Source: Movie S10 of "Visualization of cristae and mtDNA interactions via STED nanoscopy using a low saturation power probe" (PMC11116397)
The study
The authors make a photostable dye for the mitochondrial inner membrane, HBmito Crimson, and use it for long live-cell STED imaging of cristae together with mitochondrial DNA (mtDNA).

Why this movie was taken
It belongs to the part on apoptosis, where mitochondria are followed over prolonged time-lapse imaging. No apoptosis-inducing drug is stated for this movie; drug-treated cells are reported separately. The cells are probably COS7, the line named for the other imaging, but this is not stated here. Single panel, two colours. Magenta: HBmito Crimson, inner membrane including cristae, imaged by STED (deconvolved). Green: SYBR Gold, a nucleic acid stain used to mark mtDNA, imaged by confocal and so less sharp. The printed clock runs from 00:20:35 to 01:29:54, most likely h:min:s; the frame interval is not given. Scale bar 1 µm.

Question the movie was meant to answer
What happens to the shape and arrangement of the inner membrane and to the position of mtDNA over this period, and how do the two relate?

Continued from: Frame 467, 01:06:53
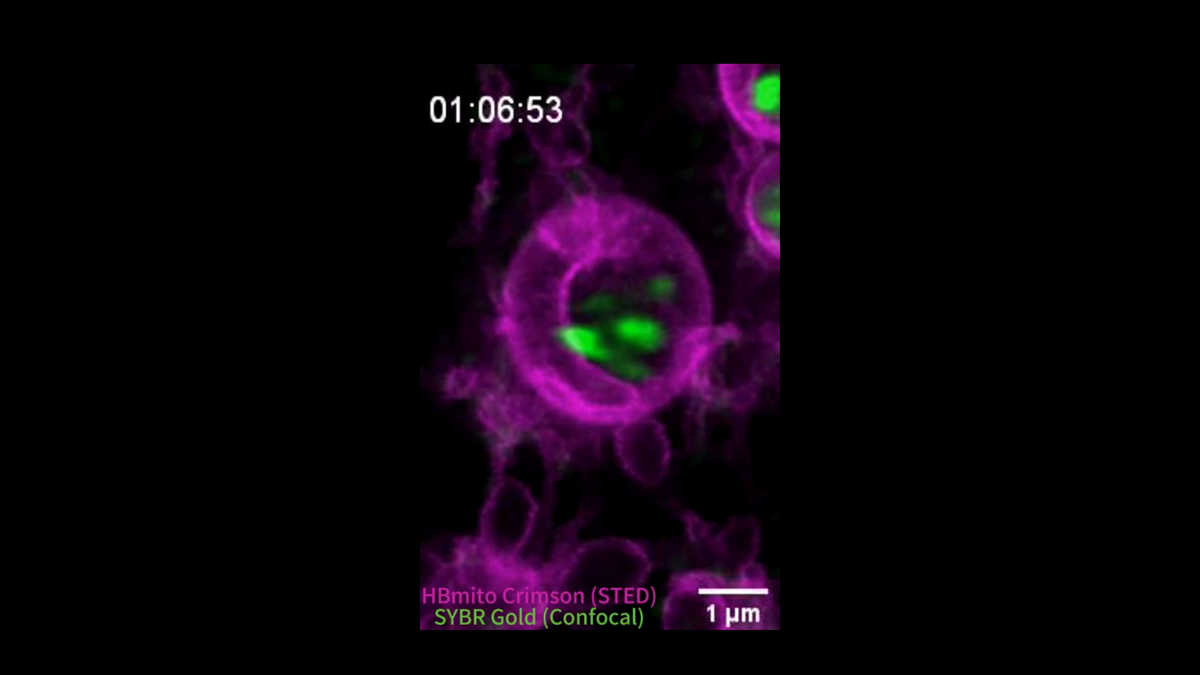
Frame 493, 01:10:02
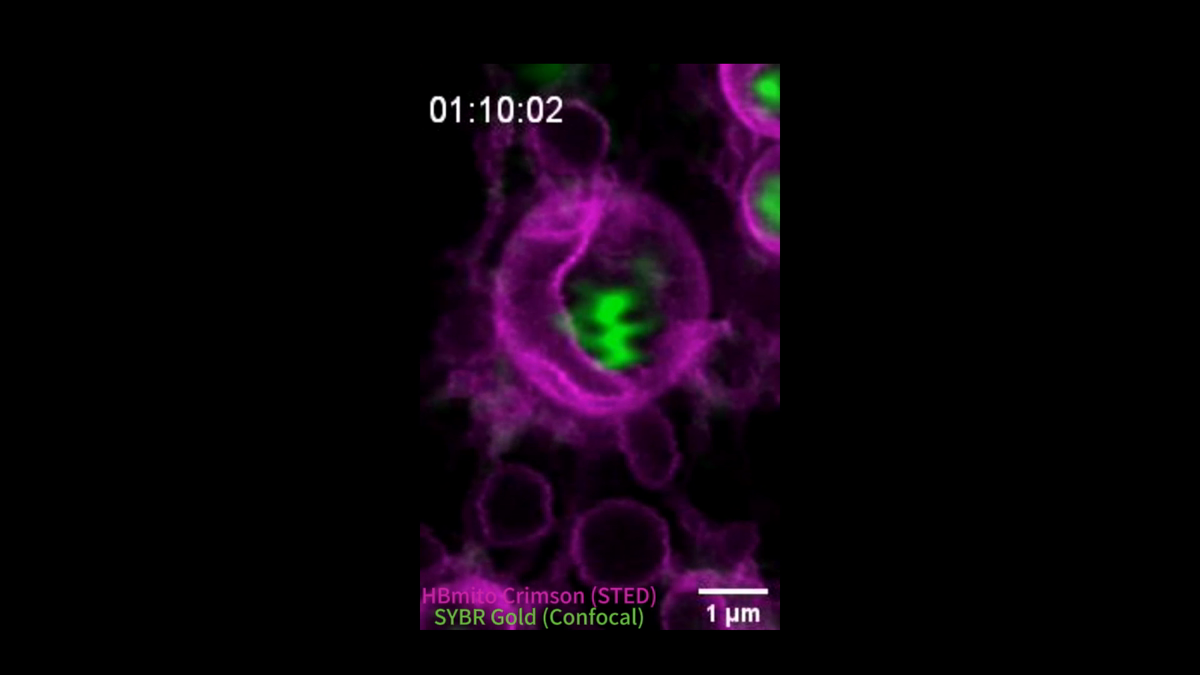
The clearest change is in the DNA-free compartments around the mitochondrion, which are inflating into round vesicles. The elongated one at lower left was still oval at 01:09:03 but nearly circular by 01:09:32, widening from about 0.75 to 1.05 µm. Its larger neighbour showed a full circle by then and is now about 1.4 µm wide, and another rounded above the organelle. Water entry into compartments with slack membrane would produce this, although focus may reveal wider sections. Links to strands suggest swelling ER or vacuoles, but a thin outline without folds would also fit herniated inner membrane. SYBR Gold is also starting to build up in the membranous strands beside the mitochondrion, while the organelle's own shell and the vesicle rims stay unstained, so nucleic acid or dye is probably collecting outside.

The mitochondrion itself stayed about 3.1 by 3.3 µm, so its rounding has nearly stopped. Its steep inner wall lengthened by 01:08:05 into a bent partition reaching the membrane cap, so the retraction I described was temporary. The left crescent remains DNA-free while mtDNA regroups beside this wall, finally as a jagged column; that zigzag may reflect clumps moving during the scan.

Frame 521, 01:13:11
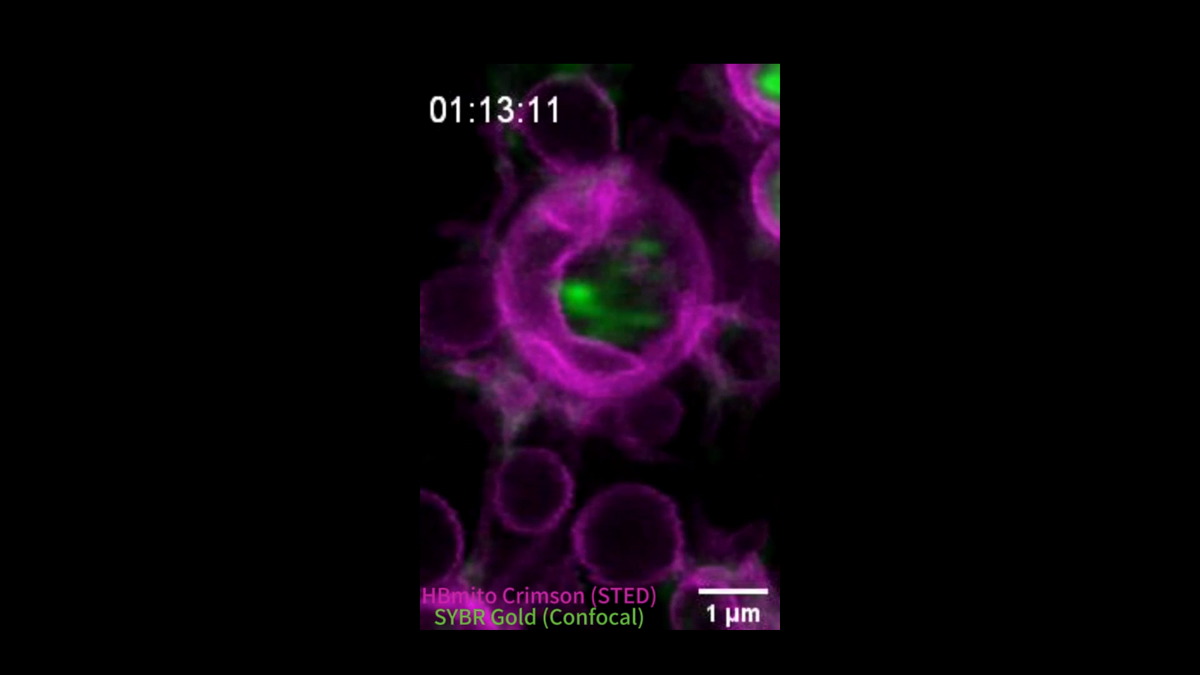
The swelling outside the mitochondrion is spreading, while the mitochondrion itself holds at about 3.1 by 3.3 µm. The large DNA-free vesicle below it grew from about 1.4 to 1.6 µm and the one above from about 1.0 to 1.3 µm, and another filled out beside the left flank. The elongated vesicle touching the lower boundary stretched, then rounded by 01:12:12. Smooth, round outlines point to water entering closed compartments, whether ER, vacuoles or herniated inner membrane, although focus may exaggerate their growth. SYBR Gold signal in the nearby strands kept strengthening, by roughly half in three minutes, but the vesicles' interiors stay dark.

Inside, the inner membrane is still remodelling without a change in organelle size. The bent partition's lower part became a rounded wall with an oblique floor. Its upper part blurred into the membrane cap at 01:12:42, just as the whole field shifted by about 0.15 µm, so a change of imaged plane may explain that. By 01:13:11 the lower-left crescent had narrowed, leaving a lens-shaped DNA-free space beneath the floor; membranes may be touching or fusing there.

The mtDNA repeatedly spread and regrouped, ending as a bright clump against the curved wall with fainter streaks beside it. It remains mobile but confined.

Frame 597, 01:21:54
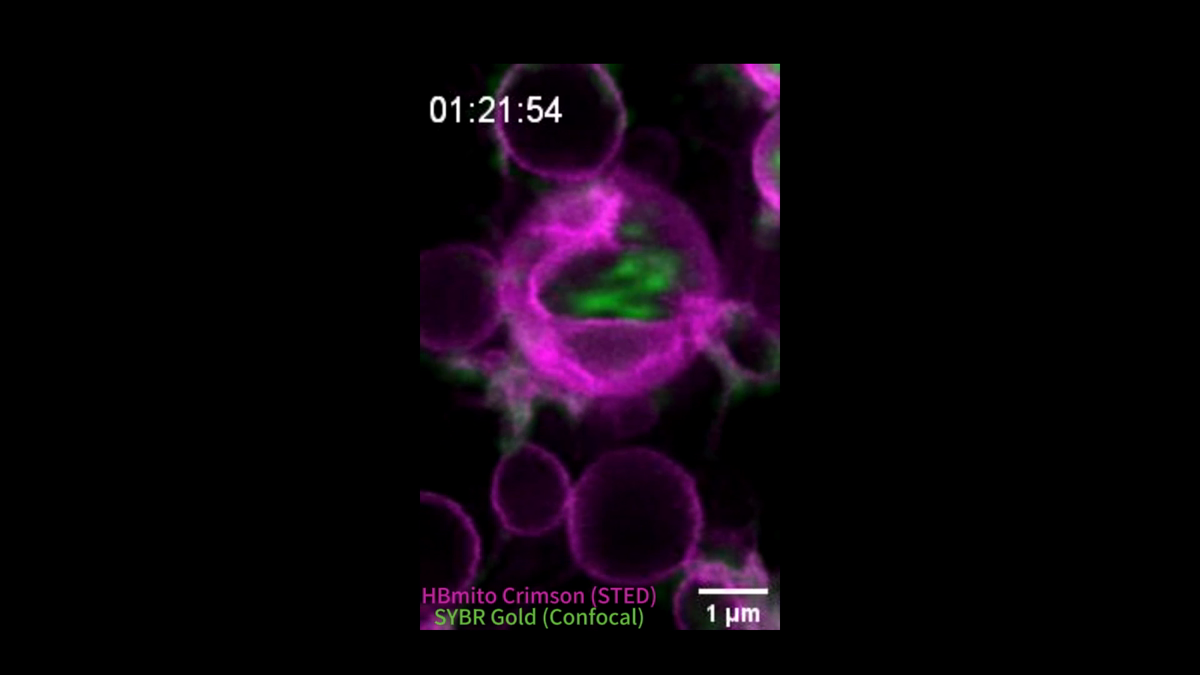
The inner membrane is redistributing space inside a mitochondrion of nearly fixed size (about 3.1 by 3.3 µm). The DNA-free compartment beneath the floor became a clear teardrop by 01:16:05, then deepened overall from about 0.4 to 0.8 µm as the floor rose and flattened. Meanwhile, the left wall sharpened into a V, then rounded and moved outward, halving the left crescent to about 0.4 µm. Fluid may be shifting between compartments, or membranes may be sliding and fusing. Either would make the narrowing lens I described an expanding space, probably a ballooned crista lumen, though one plane cannot prove this.

The mtDNA first packed into the V, then moved away and regrouped, ending as slanted streaks toward the right. Its lower edge now follows the flat floor, and none visibly enters the compartment below. A faint patch beside the membrane cap shows that the pocket remains open there.

Outside, SYBR Gold in the strands rose by about another half and now stands out clearly, although the mitochondrion's shell is still intact in this plane. The signal could be mtDNA or RNA arriving from elsewhere, or dye moving to new sites. The largest vesicles grew to about 1.8–1.9 µm, and the lower one presses against its smaller neighbour without visibly fusing, so swelling continues.

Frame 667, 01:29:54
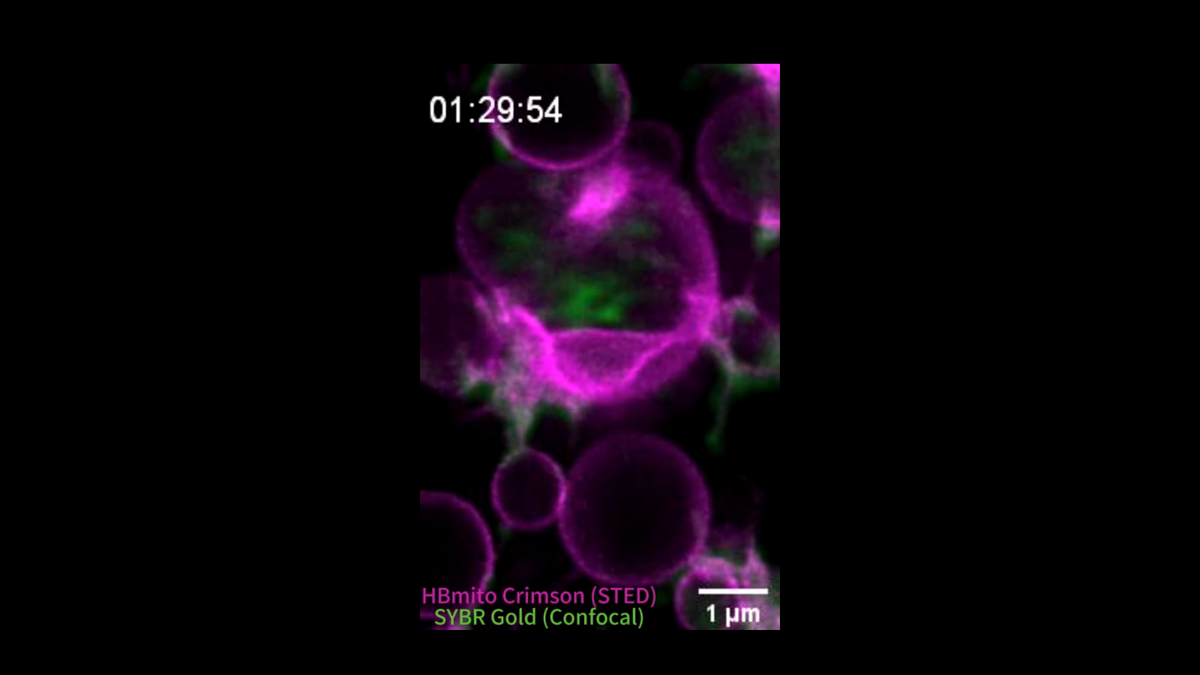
The mitochondrion's inner-membrane shell gives way beside the membrane cap, and its matrix balloons outward, carrying mtDNA with it. The shell held its shape until 01:29:10, while the mtDNA alternated between diffuse and clumped. By 01:29:25 the thick wall had begun to open, and over the next 30 s a thin-walled bulge pushed out, widening the organelle from about 3.1 to 3.9 µm as the cap shrank to a compact patch. Swelling pressure probably unfolded the layers, or pushed inner membrane through a torn outer membrane. The latter is the herniation named in the movie's title and matches extrusion through widening BAX/BAK pores in apoptotic cells (PMC6120664), but the outer membrane is unlabelled here. Faint mtDNA patches now occupy the bulge, still within its outline, so release into the cytosol is not shown. The floor still excludes mtDNA from the compartment below.

A neighbouring mitochondrion ballooned in the same way between 01:27:43 and 01:28:12, becoming a pale, thin-walled sphere with mtDNA spread inside. Sudden failure of the shell is therefore not confined to one organelle, and a focal shift alone is unlikely. SYBR Gold in the outside strands was already strong before this rupture, so the rupture cannot be its original source.

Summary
The inner membrane encloses the matrix and folds into cristae; mtDNA nucleoids lie in the matrix spaces between them. This mitochondrion was already swollen at 00:20:35, with few crossing cristae and clustered mtDNA in a cleared centre. It widened gradually to about 3 µm by 00:31:15, then narrowed as remaining membranes formed curved flank partitions (00:36:21) and, by 00:51:51, a nearly continuous shell around the main mtDNA pocket. From about 00:52 to 01:07 the organelle rounded from a 5.4 µm long body to a near-sphere of about 3.1 by 3.3 µm, probably through membrane tension. A separate nucleoid beyond the shell's roof disappeared from view around 01:02, possibly by leaving focus. Inner partitions then kept remodelling at nearly constant organelle size, while DNA-free vesicles inflated and SYBR Gold built up in strands outside. After 01:29:10 the shell gave way within about 45 s, forming a thin bulge containing faint mtDNA; a neighbour had ballooned likewise about 90 s earlier. Light and dye stress is a strong candidate cause: inner-membrane dyes can make COS-7 mitochondria swell within tens of STED frames or fewer (PMC9907107), and photo-oxidation causes crista fusion and swelling (PMC10691360). Apoptosis is not established.

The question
The movie answers this partly. Cristae change from short transverse folds (00:20:35) to curved partitions (00:36:21), then to an enclosing shell (01:00:49) that rounds (01:10:02) and partly opens (01:29:54). mtDNA position follows this architecture: clumps move within the crista-free space, their outer edge often matches its walls, and they spread into the bulge once a wall is lost. This supports membranes acting as barriers, but one plane cannot show whether compartments are sealed, or whether membranes move mtDNA or merely confine it. The title claims inner-membrane herniation and mtDNA leakage. A herniation-like bulge is visible, but its mtDNA stays inside the outline, and without an outer-membrane label herniation cannot be told from general ballooning. The initial crista loss precedes the movie; a companion movie (S8, captioned "after STED time-lapse imaging") shows mitochondria swelling and losing cristae between 08:55 and 16:25. Without an apoptosis marker or an unilluminated control the cause remains open.

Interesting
First, SYBR Gold in membranous strands outside the mitochondrion rises from about 01:06 and has roughly quadrupled by 01:28:41, before the shell opens, while the mitochondrial shell stays almost unstained. It could be stained RNA, redistributed dye or mtDNA leaked from mitochondria outside this plane. I am confident of the signal and its timing, not its source; RNase treatment, a TFAM nucleoid label and anti-DNA staining would help separate these.

Second, DNA-free vesicles swell alongside the mitochondrion, the largest reaching over 2 µm. Growth is fairly certain, although focus may exaggerate it; identity is uncertain. Links to strands suggest ER, but in companion Movie S9 mtDNA enters a similar thin vesicle that the authors call herniated inner membrane. ER, endolysosomal and outer-membrane markers would identify them, and lower light doses would test phototoxicity.

Third, the compartment beneath the floor expands yet shows no mtDNA, even at 01:29:54. It may be a ballooned crista lumen rather than matrix. I am moderately confident of exclusion, less of identity. Matrix and intermembrane-space fluorescent proteins, or correlative electron tomography, could decide.

